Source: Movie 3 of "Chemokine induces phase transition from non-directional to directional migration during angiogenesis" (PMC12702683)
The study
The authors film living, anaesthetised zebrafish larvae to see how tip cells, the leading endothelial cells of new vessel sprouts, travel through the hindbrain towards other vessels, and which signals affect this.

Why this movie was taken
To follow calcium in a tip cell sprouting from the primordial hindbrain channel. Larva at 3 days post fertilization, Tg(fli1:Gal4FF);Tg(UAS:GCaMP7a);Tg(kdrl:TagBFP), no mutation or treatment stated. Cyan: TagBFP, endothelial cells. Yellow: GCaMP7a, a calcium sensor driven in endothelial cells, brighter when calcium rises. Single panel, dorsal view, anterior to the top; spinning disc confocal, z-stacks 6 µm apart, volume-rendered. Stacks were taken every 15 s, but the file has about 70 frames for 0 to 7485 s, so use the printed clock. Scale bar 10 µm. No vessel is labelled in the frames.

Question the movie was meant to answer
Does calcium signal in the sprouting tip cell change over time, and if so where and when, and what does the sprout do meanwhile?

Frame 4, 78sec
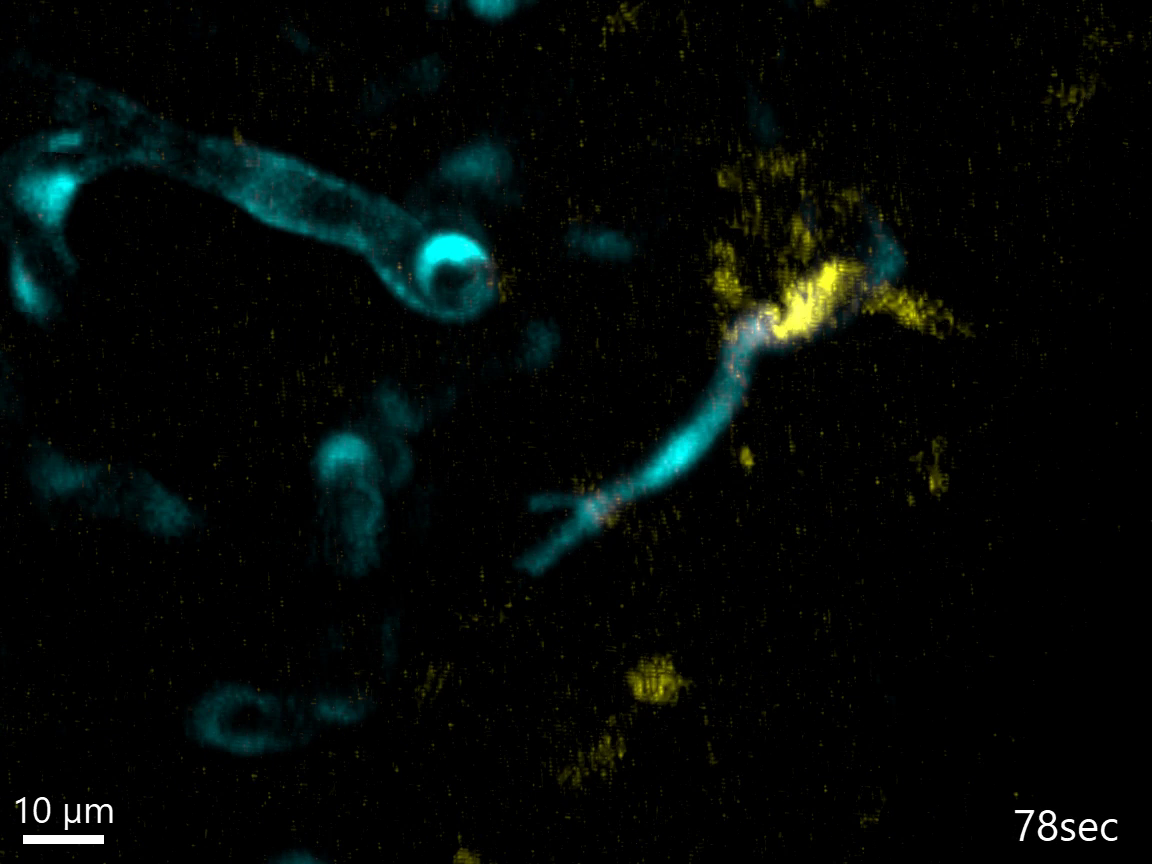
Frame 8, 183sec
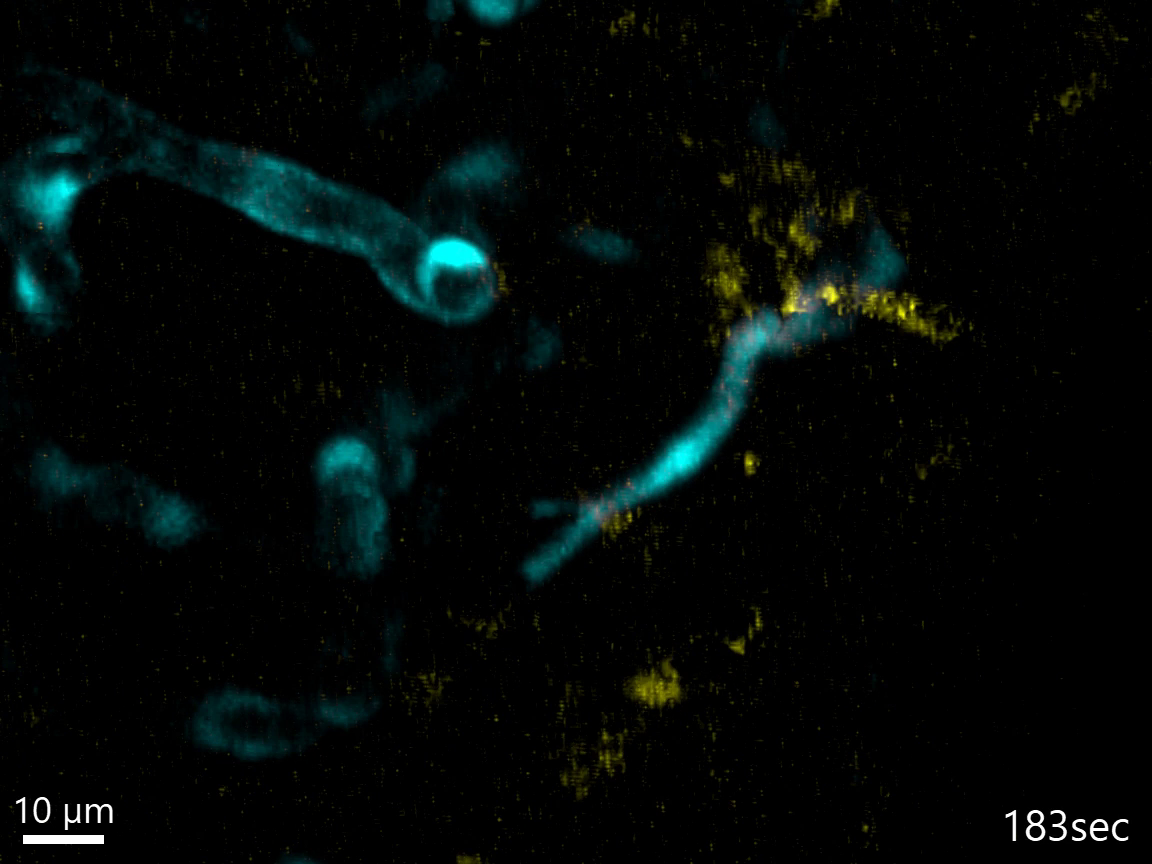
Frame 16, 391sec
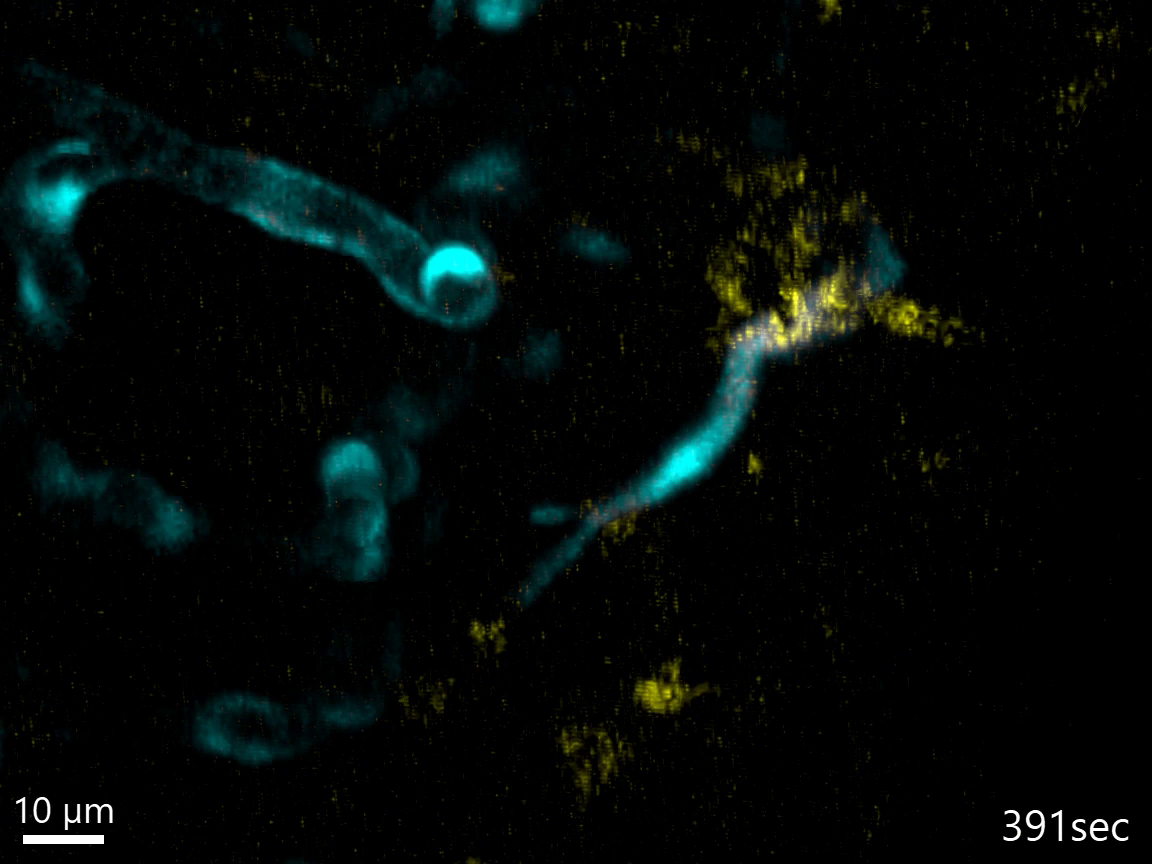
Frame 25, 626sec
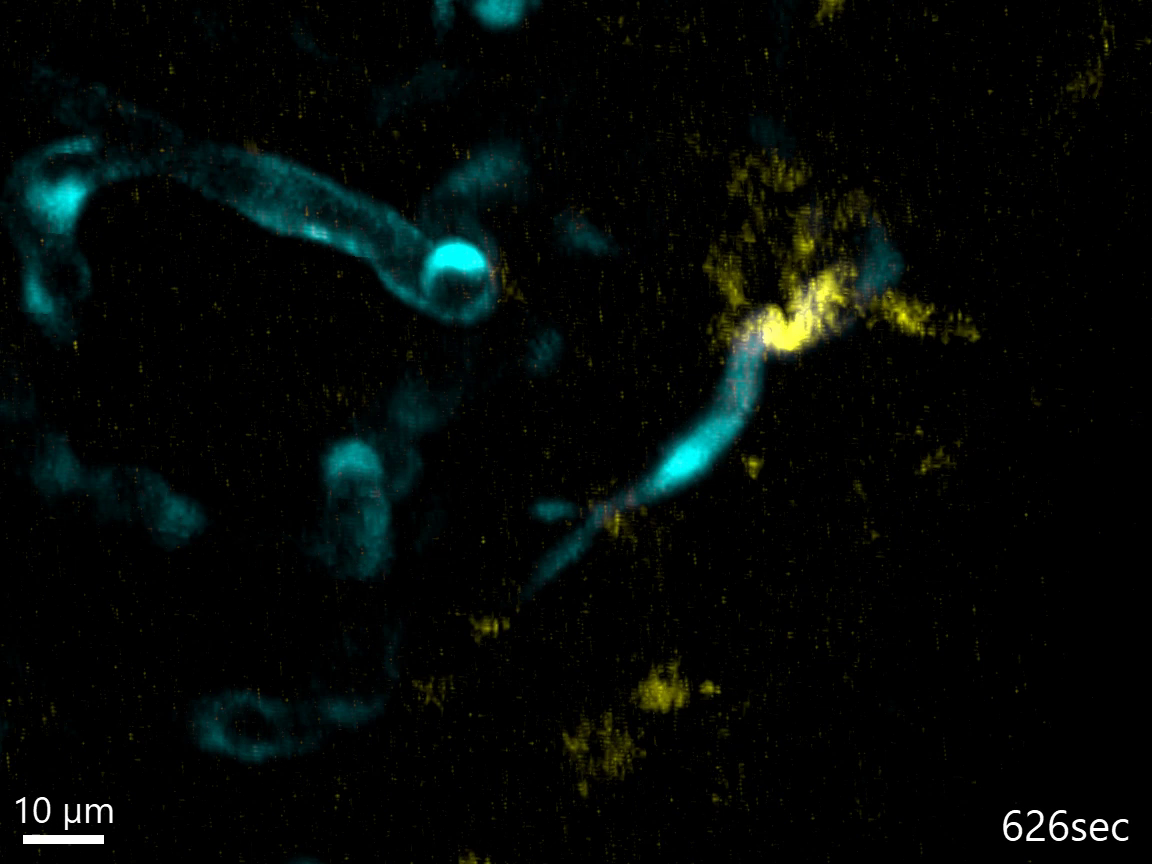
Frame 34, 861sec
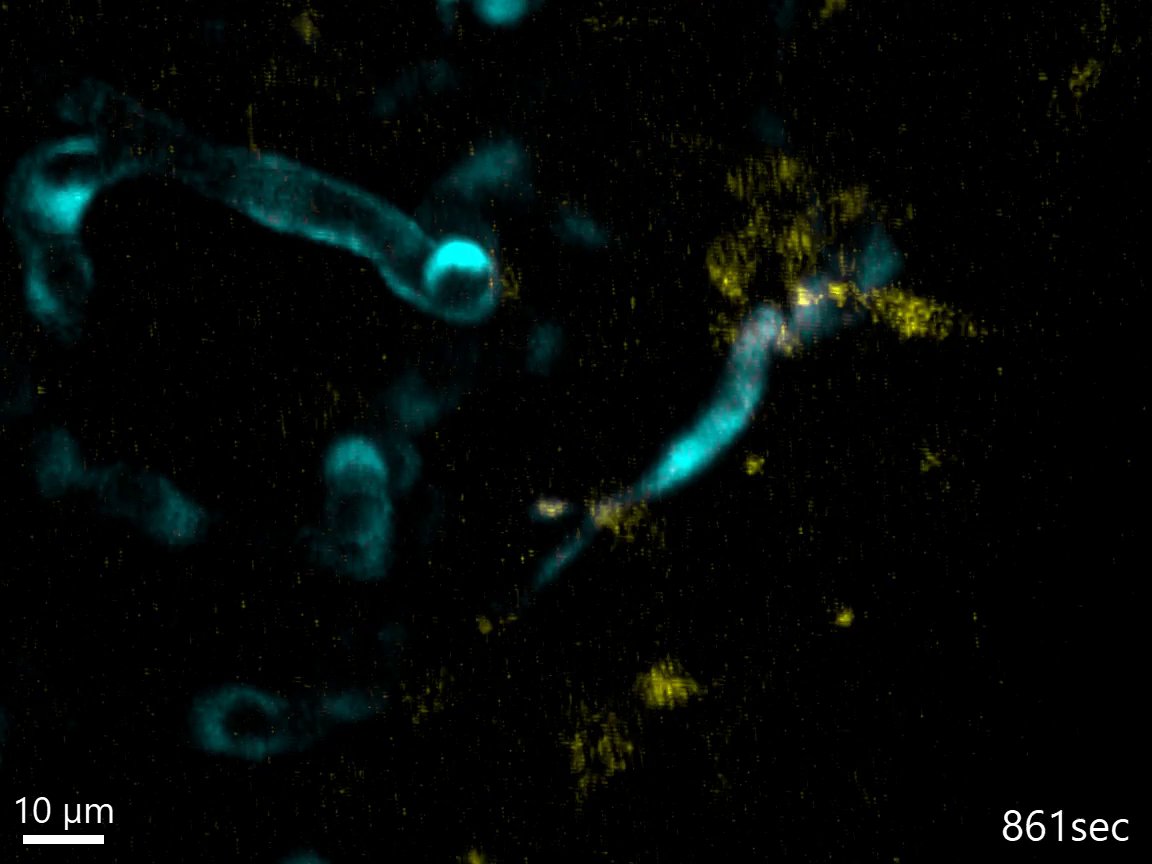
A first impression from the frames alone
Basal calcium pulses repeatedly stop at the same bend, marking a stable functional boundary. Seen: about eleven GCaMP7a pulses fill the base and largely end at the bend (clear in frames 4, 22, 25, 26, 40, 54 and 64). The shaft stays near rest, and TagBFP shows a notch at or just behind the bend. The shaft lights in frame 60, so it contains working sensor. Inference: the bend is probably a junction between a following cell and the tip cell, with weak or gated coupling. A calcium compartment within one cell would look similar.

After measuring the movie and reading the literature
Calcium pulses at sprout base stop short
In one growing zebrafish brain vessel sprout, the base flashes with calcium again and again, but the flashes stop at one line, which is probably the border between a following cell and the leading tip cell, although no cell border was labelled.

What could not be tested comes first: this movie carries no junction or nuclear label, so whether the stop line is a cell border is inferred.

The observation holds, in one sprout. The base fired 13 times after frame 1. In 17 of 17 pulse frames measured, the calcium edge lay within 2.5 µm of path, with no drift over time. The shaft's mean rise was 2.8% of the base's; at 11 of 13 onsets it stayed within the range of quiet frames. In two (frames 11 and 64) it rose slightly, so the stop is strong but not absolute. Frame 60 shows that a shaft signal is detectable when present. The notch in the vessel marker is not the wall: pulses cross it and end about 4 µm further on.

I read the line as the border between a follower or parent-vessel cell and the tip cell. The best support is Movie 4, which looks like the same sprout later: 8 of 8 pulses still stop at the base, at 104-112 px, while the bright spindle that is probably the tip nucleus moves 7 µm away, and none raises the shaft above its quiet limit. By the main movie's last frame the shaft hangs from the base by a thread. In Movie 1, another sprout, a second nucleus sits in the blob left behind late in migration. Yet in frames 16 and 31 that blob had no detectable nucleus, so a base blob early in migration is not proof of a second cell. I therefore give the two-cell reading 80% and a compartment within one cell 15%.

The reader's 'weak or gated coupling' is untested. Four of five tip events followed high base signal by one frame, but the p value is 0.087 once the choice of lag is counted. Displayed frames 26 s apart cannot resolve waves when events last about 20 s.

The source paper counts leading-front events and, in the text and figures seen, does not discuss base pulses; its supplementary figures were unavailable. Yokota 2015, using the same sensor line in trunk sprouts, already reported that 78.9% of stalk and 91.6% of tip oscillations were independent of the neighbour. What remains new is small: one hindbrain sprout with a measured stop line, and a base that keeps pulsing in the directional phase when the tip region rises by no more than 3 grey levels. It cautions against scoring base pulses as tip-cell activity.

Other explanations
1. Calcium compartment within one cell. For: protrusion-only signals occur in this sprout (frames 27, 66, 67); in early Movie 1 the base blob lacks its own nucleus. Against: the line stays with the base as the spindle leaves (8 of 8 pulses); thread in frame 70. About 15%.

2. Display or depth artefact (clipping, little sensor in the shaft). For: clipped display, low resting shaft signal. Against: frame 60 lights the shaft at 47 levels; repeats in Movie 4. It can hide a spread of a few percent but not make the sharp edge. About 3% as the whole explanation.

3. Pulses enter the shaft between displayed frames. For: frame 60 follows a base pulse at 59; frames 34 and 45 show small rises one frame after an onset. Against: at 13 of 13 onsets the shaft is at most 8% of the base. About 5% as the rule; open for single events.

4. Two cells with gated or delayed coupling (a sub-case of the main reading, not exclusive of it). For: 4 of 5 tip events (27, 45, 60, 66; not 50) follow a high-base frame by one frame, p = 0.015 by circular shift. Against: p = 0.087 for the best of three lags; chosen after seeing the data. About 10%.

5. Base signal from the parent vein rather than a stalk cell: open, and still a two-cell reading.

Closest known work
PMC4720519 (Yokota 2015, eLife; opened), cited by the source authors as their own earlier work, same sensor line. Same: both tip and stalk cells oscillate; 78.9% of stalk and 91.6% of tip oscillations are independent of the neighbour, so mostly not intercellular waves. Differs: trunk sprouts from the dorsal aorta, with nuclear label; no subcellular stop line in the passages read. What is left as new: one hindbrain sprout in which the stop line is measured and persists into the directional phase.

PMC6374405 (tmem33, Nat Commun 2019; opened by keyword): endothelial oscillations need tmem33; nothing on crossing cell borders in the passages returned.

PMC6406946 (endothelial gap junction review; not opened, abstract): background.

Liu et al. 2020, cited in the source for local events in retracting protrusions: not found by search, not opened.

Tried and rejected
Duplicate frames: none found. Drift up to about 20 px corrected; Movie 4 re-registered on the base alone, edges still 104-112 px. Notch as the wall: rejected. No sensor in the shaft: rejected by frame 60. Red bleed-through as the Movie 1 base nucleus: rejected, but the same check showed no such nucleus in frames 16 and 31. Absolute stop: rejected, small shaft rises at 2 of 13 onsets. Lag test for coupling: weak, not claimed. Movie 4 as the same larva: visual match only, image registration gave r = 0.48.

